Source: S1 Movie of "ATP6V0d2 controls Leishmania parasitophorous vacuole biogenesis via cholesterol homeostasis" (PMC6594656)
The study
The authors infect mouse RAW 264.7 macrophages with the protozoan parasite Leishmania amazonensis, which lives inside host cells in membrane-bound parasitophorous vacuoles. They stably knock down ATP6V0d2, one isoform of the d subunit of the V-ATPase proton pump, and test what it does in infection.

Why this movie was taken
To follow infected living cells over time. Left: control macrophages expressing a nonsilencing shRNA. Right: ATP6V0d2 knock-down macrophages (labelled "vATPase knocked-down"; only this subunit isoform was targeted). Both were activated with IFN-γ/LPS before parasites were added ("ACTIVATED"). Green: GFP expressed by the macrophages. Red: DsRed2 expressed by the parasites. No vacuole marker is mentioned. Live confocal imaging; the printed clock (days:hours:minutes:seconds) runs from 0d00:30 to 1d16:30. The frame interval and the time since infection at the start are not stated for this movie. Scale bar 30 µm.

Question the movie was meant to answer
How do the vacuoles holding the parasites behave over time in control and knock-down macrophages, and do they differ?

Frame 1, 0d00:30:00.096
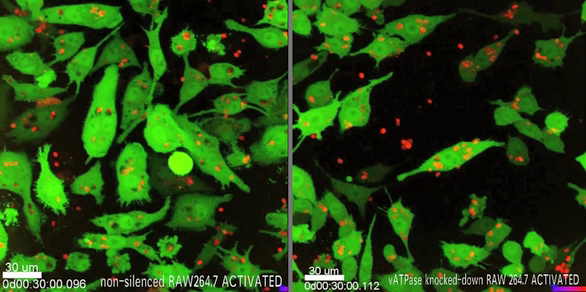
RAW 264.7 macrophages fill their cytosol with GFP, and many already carry *Leishmania amazonensis* expressing DsRed2. After uptake, the parasite lives in a phagosome-derived parasitophorous vacuole. In other work, this species' vacuole fuses with late endosomes and lysosomes and can swell into a spacious, acidic compartment. The V-ATPase pumps protons into such compartments. Its d subunit helps couple the ATP-hydrolysing V1 sector to the membrane-embedded V0 sector, and d2 is only one isoform, so knocking it down need not abolish acidification. The movie asks whether losing d2 changes vacuole growth; it does not measure pH. IFN-γ/LPS should also have primed microbicidal responses such as nitric oxide production.

With no membrane marker, a vacuole shows only as a gap in cytosolic GFP, ideally with a parasite inside. In both populations most parasites now sit singly or in small groups with little or no resolvable space around them. In the control close-up a few parasites lie in small GFP-free pockets, while other pockets hold none and may be ordinary endosomes or macropinosomes. Some parasites remain between cells. Most macrophages are spread or elongated, some with fine protrusions; a few are rounded or blebbed, probably dividing or dying. Neither population yet contains conspicuously large vacuoles, so both start from a similar state.

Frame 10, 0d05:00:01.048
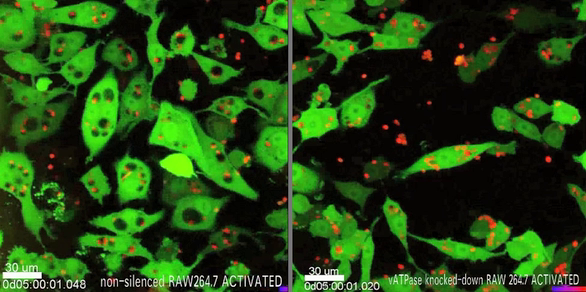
The control macrophages are now building spacious parasitophorous vacuoles, while the knock-down cells mostly are not. In the controls, small pockets around parasites become distinct by about 1.5 h on the clock and keep widening, so by 5 h several are rounded spaces roughly 8-14 µm across. Many hold a parasite against the rim, as expected for *L. amazonensis*, which anchors to the vacuole membrane. Pockets without a visible parasite may hold one out of focus, or may be other swollen endosomes.

Growth over hours suggests continuing membrane delivery by fusion with endosomes and lysosomes, plus fluid entry, though no fusion with these organelles is resolved here. Knock-down cells also carry many parasites, but most remain tightly surrounded by cytosol. Low uptake therefore does not easily explain the difference. d2 loss probably limits vacuole enlargement, through fusion, ion-driven swelling or membrane composition; the movie cannot say which.

Macrophages in both populations are already dying, probably by apoptosis. One control cell rounds up between 1 and 1.5 h and has fragmented by 5 h; another contracts and blebs between 3 and 3.5 h. An infected knock-down cell blebs between 1.5 and 2 h and is lobed by 5 h. Death this early precedes large vacuoles and does not separate the two populations.

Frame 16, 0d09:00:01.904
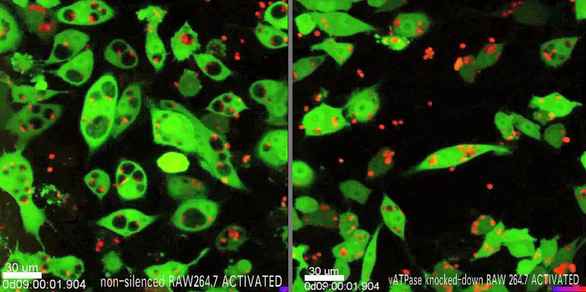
The control macrophages keep enlarging their parasitophorous vacuoles, and some vacuoles now appear to merge. In the long spindle-shaped control cell, three neighbouring pockets at 5 h become two by about 6.5-7 h and one space roughly 15-20 µm across by 9 h. This suggests fusion between vacuoles, although a shift in focus could hide a separating membrane. Other control vacuoles widen without merging, leaving only thin strips of cytosol between them. Many still hold only one or a few visible parasites, so parasite crowding is unlikely to drive the swelling; membrane and fluid delivery fits better.

Knock-down macrophages open only a few small pockets around parasites, so their vacuole growth looks limited rather than abolished. Residual d2 or other d isoforms could explain this.

A control macrophage blebs abruptly between 6 and 6.5 h and has lost its GFP by 9 h, leaving its parasites behind. A knock-down cell blebs at about 8 h and then fragments, so death is not confined to cells with large vacuoles.

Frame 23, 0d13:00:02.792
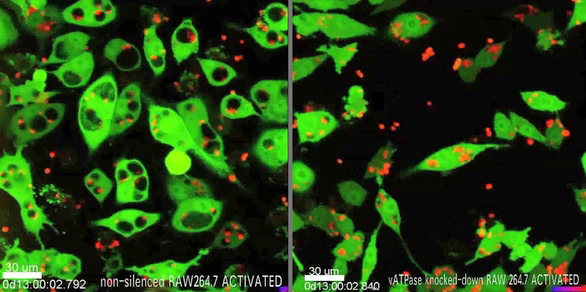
The control macrophages continue to remodel their parasitophorous vacuoles toward fewer, larger compartments. In one compact control cell, separate pockets at 9 h give way to a single space roughly 15 µm across by 12 h, which supports fusion between vacuoles, though a focus shift remains possible. Another control cell, with tightly clustered parasites until about 10.5 h, has opened a wide vacuole by 12 h, so enlargement can start late. Across the control field, the total clear space rises little after about 10 h, so the bigger vacuoles now owe more to pooling and less to new volume. Elsewhere, thin strips of cytosol still separate neighbouring vacuoles, so contact alone does not guarantee rapid merging.

The knock-down macrophages do make space around some parasites, but these pockets stay only a few micrometres wide while many parasites remain tightly enclosed. This persistent gap favours impaired enlargement over a short delay, although late catch-up is not excluded.

Two knock-down cells bleb, one between 11 and 12 h and another abruptly between 12.5 and 13 h, probably apoptosis. Neither had a large vacuole, so vacuole swelling is not required for host death. A shrunken control cell that had blebbed hours earlier loses most of its GFP by 9.5 h, as expected when an uncleared apoptotic cell finally leaks.

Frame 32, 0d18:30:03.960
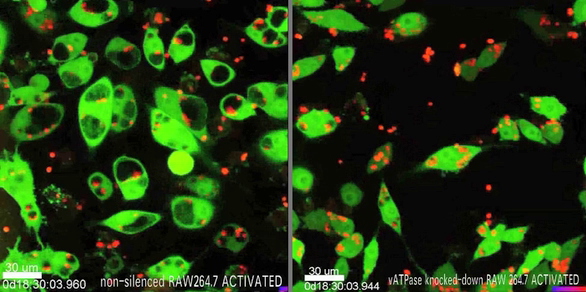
The control macrophages are consolidating their parasitophorous vacuoles, and fusion between vacuoles now looks more convincing. In one compact cell, thin cytosolic strips separate several pockets until 14 h; by 15 h most have become one space about 20 µm across, which persists to 18.5 h. A flat spindle-shaped cell keeps two touching vacuoles until 15.5 h, then has one elongated space by 16 h that also lasts to 18.5 h. Long contact followed by abrupt, lasting loss of the partition suggests that a triggered membrane-fusion step limits merging. In other work, phagosomes also rest against *L. amazonensis* vacuoles for hours before a fusion that takes minutes (PMC2998430). A small neighbouring pocket remains separate in the compact cell, so fusion is not indiscriminate. Merging pools existing volume and brings parasites together; they gather along the rim facing the main cytosol, consistent with continued attachment.

Knock-down macrophages still hold clustered parasites in tight or small spaces, weakening the case for a simple delay. The two cells already blebbing at 13 h lose their GFP by 18 h, one of them abruptly after 17 h, probably through membrane rupture after apoptosis, leaving parasites or debris behind.

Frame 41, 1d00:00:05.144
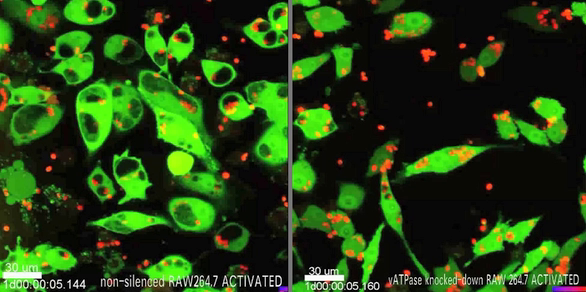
The control macrophages now mostly maintain their large parasitophorous vacuoles; they are fewer and larger than at 10 h, but together enclose no more clear space. Membrane delivery may therefore roughly balance recycling. A smaller control cell is still remodelling: its several parasite-containing pockets reduce to two by 20 h, and the last partition disappears between 22 and 22.5 h, again suggesting fusion. Another control cell keeps two big vacuoles apart across about 9 µm of cytosol, so lack of contact probably limits merging there.

Fusion does not fix the final size. In the flat spindle cell the fused vacuole shrinks steadily, and at about 22.5 h one of its parasites turns up well away from it, in a small pocket of its own toward the cell tip. Membrane retrieval or fission could do this, though tilting out of the plane could contribute. In other work, fused *L. amazonensis* vacuoles also shrink back within hours (PMC3279510).

A spread control macrophage with only small vacuoles contracts and blebs between 20 and 21 h, then dims between 22 and 22.5 h. By 24 h it is a smooth, faint sphere, consistent with apoptosis passing into secondary necrosis. Its parasites remain beside it.

Knock-down macrophages elongate and change shape, so they remain active, yet their parasites stay in tight or small spaces. A general loss of viability therefore does not explain the defect.

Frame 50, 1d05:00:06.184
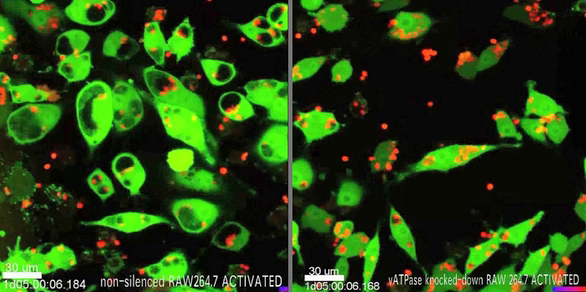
The control macrophages can still fuse large parasitophorous vacuoles more than a day into the recording. In the cell whose two big vacuoles were held apart, the band of cytosol narrows from about 9 µm at 24 h to a thin strip at the cell edge by 1d01:00. This strip lasts to 1d02:00; by 1d03:00 there is one long, crescent-shaped space, which persists to 1d05:00. The vacuoles thus met an hour or more before the partition was lost, which fits fusion following sustained contact.

Other control vacuoles are not growing. The compact cell withdraws its protrusions and rounds up while its fused vacuole persists, but the vacuole's cross-section falls by roughly a third, to about 125-150 µm². In the flat spindle cell, which now extends a long tail, the fused vacuole fades to small pockets by about 1d05:00. Retrieval of membrane and fluid could explain both, though a moving focal section could exaggerate them.

Knock-down spindle cells shorten and then re-extend their tails within hours, showing active adhesion and cytoskeleton. Their parasites stay in tight clusters or small pockets; in one, several pockets bunch into a single space only about 6-8 µm across as the cell shortens.

The dying control sphere fades further and loses its smooth outline, supporting membrane leakage. A brighter rounded control cell turns scalloped and smooth again, which alone does not establish death.

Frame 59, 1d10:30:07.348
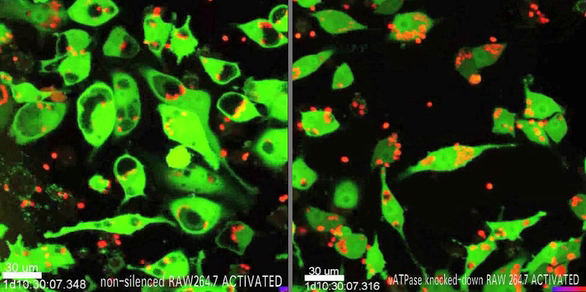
The control macrophages are mostly maintaining their parasitophorous vacuoles, but fusion continues. In one heavily infected control cell, two touching vacuoles separated by a thin, parasite-lined strip at 1d09:00 have become one space by 1d09:30, and it stays single to 1d10:30. The crescent-shaped vacuole stays undivided through 1d10:30, which strengthens the case for fusion over a brief focus shift. Not every vacuole persists: in one control cell that extends new protrusions, the large clear space is hard to find by 1d10:30, through shrinkage or movement out of the plane.

A small control macrophage with two parasite-containing pockets shows narrowing pockets by about 1d08:00-1d09:00, then abruptly contracts and blebs by 1d09:30. By 1d10:30 it is a compact, GFP-retaining remnant with parasites at its edge, consistent with apoptosis before membrane rupture. The bright rounded control cell alternates between smooth and scalloped outlines but keeps its GFP, so this outline alone does not signal imminent lysis. The old dying sphere has lost its remaining GFP.

Knock-down macrophages still change shape while holding parasites in tight clusters or small pockets, so no late catch-up is apparent. In one spindle cell the bunched parasites string out in a row as the cell stretches and bunch again as it shortens, so their earlier sharing of one space may be stacking rather than fusion. One already dim, heavily infected knock-down cell fades almost completely, leaving parasites behind and suggesting membrane leakage.

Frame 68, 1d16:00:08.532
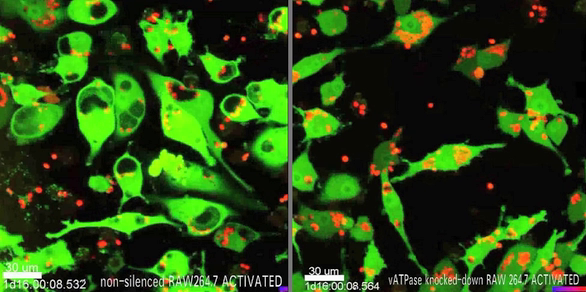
The control macrophages still hold large parasitophorous vacuoles near the end, but these remain pliable and fusion-competent. The crescent-shaped vacuole shortens into a broad cap by 1d12:30 as its host narrows and extends a tail; cytoskeletal forces may reshape it, though fluid loss or tilting out of the plane could contribute. In the neighbouring cell, a small parasite-containing pocket and the larger one it touches become one space between 1d14:00 and 1d16:00, probably by fusion. A thin partition still separates that space from a third vacuole, so fusion stays selective. In another control cell, parasites clustered on one side of the vacuole until about 1d14:00 line more of a smaller, rearranged vacuole by 1d15:30, so their clustering is reversible.

Vacuolated hosts also die. In the heavily infected cell with one fused vacuole, the clear space vanishes between 1d12:30 and 1d13:00 as the cell rounds up, leaving its parasites packed in bright cytosol; the cell body breaks up between 1d15:00 and 1d15:30. Vacuole collapse here precedes host rupture, but the movie cannot say whether it causes it. Another vacuolated cell loses nearly all its GFP between 1d15:30 and 1d16:00 without obvious blebbing, suggesting lytic rupture. The bright rounded control cell breaks into lobes between 1d13:00 and 1d13:30 and stays fragmented yet GFP-filled, consistent with apoptosis.

Knock-down macrophages extend long processes, yet their parasites remain in dense clusters or pockets less than about 10 µm across. d2 loss therefore appears to limit vacuole enlargement throughout, rather than delay it.

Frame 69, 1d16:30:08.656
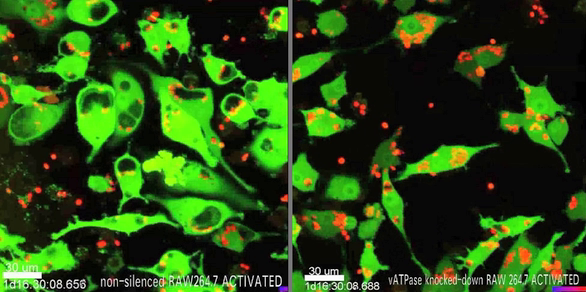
The two macrophage populations end the recording as different kinds of host. Control cells still hold spacious parasitophorous vacuoles with parasites along their rims. The cap-shaped vacuole still arches around a bulge of cytosol, which again shows a pliable compartment, and its neighbour keeps a thin partition between its two remaining large vacuoles.

In the knock-down, a spindle cell draws in part of its forked end while its dense parasite clusters stay packed in cytosol. The cell beside it keeps two parasite pockets only a few micrometres wide. A small infected knock-down cell becomes lobed around its parasites, which could be early blebbing or just movement.

d2 therefore seems to support vacuole enlargement rather than parasite entry or retention. Persistent DsRed2 does not prove the parasites are alive, and without pH or membrane markers, impaired fusion and impaired fluid accumulation cannot be separated.

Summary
*Leishmania amazonensis* lives in macrophage vacuoles derived from phagosomes, which in other work enlarge by fusing with endosomes and lysosomes. The V-ATPase acidifies these compartments, and d2 is one isoform of the subunit that helps couple its two sectors. At 0d00:30 both populations carried parasites with little resolvable space around them. Control macrophages opened distinct pockets by about 1.5 h, reached roughly 8-14 µm by 5 h and 15-20 µm by 9 h in the largest. From about 6.5 h to the last hours, neighbouring control vacuoles repeatedly became single spaces, probably by fusion. The total clear space in the control field rose little after about 10 h and later declined, while resolvable vacuoles became fewer and larger. They stayed pliable: one became a crescent, then a cap, and some fused vacuoles shrank, as described in other work (PMC3279510), or left the focal plane. Knock-down macrophages opened a few small pockets but mostly kept parasites tightly enclosed, while still changing shape and extending processes. Macrophages in both populations blebbed or lost their GFP, from the first hours on, so host death did not require large vacuoles.

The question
Control vacuoles enlarge early, appear to merge and mostly persist, whereas knock-down vacuoles stay tight or below about 10 µm. The divergence is visible by 5 h, plain at 9 h and 1d00:00, and still present at 1d10:30 and 1d16:30, which argues against a simple delay. The movie answers the behavioural question clearly for these fields, but only partly for the population and the mechanism. It shows one field per condition, without replicate counts, a rescue or a vacuole marker. Cytosolic GFP gaps can miss small or out-of-focus vacuoles, and pH, fusion and fluid entry are not measured. A later paper reports that the authors of this study proposed a role for d2 in cholesterol influx (PMC11981147), and in fly cells lysosomes lacking V-ATPase subunits can still fuse (PMC4428688), so lost acidification need not be the cause. Because only d2 was targeted, the result does not describe loss of the whole V-ATPase.

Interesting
1. Knock-down macrophages gain parasites without gaining space. The DsRed2 area within GFP-filled cells rises at least 2.5-fold over the recording, against about 1.4- to 2.5-fold in controls, and in one cell a few parasites at 9 h become a dense mass around the nucleus by 1d10:30-1d16:30. The parasites may replicate in tight vacuoles, although later uptake or focus could contribute. Confidence is moderate; track parasites in z-stacks after washing away extracellular ones, with a division or viability reporter.

2. Control vacuoles can touch for hours before their partition disappears, while other neighbouring pairs stay apart, and some fused vacuoles then shrink. Fusion may need a trigger beyond contact, such as tethering or SNARE activation, and membrane may be retrieved afterwards. Confidence is moderate for fusion, low for the trigger and retrieval; image LAMP1-labelled membranes in 3D, mix differently loaded vacuoles, and perturb fusion proteins.

3. A control vacuole vanishes between 1d12:30 and 1d13:00, and its host breaks up about two hours later. Vacuole rupture could release parasites into the cytosol and kill the host, or a dying cell could squeeze its vacuole flat. Confidence is moderate for the order, low for the cause; image a luminal vacuole dye with a membrane-damage reporter such as galectin-3 and a plasma-membrane integrity dye.

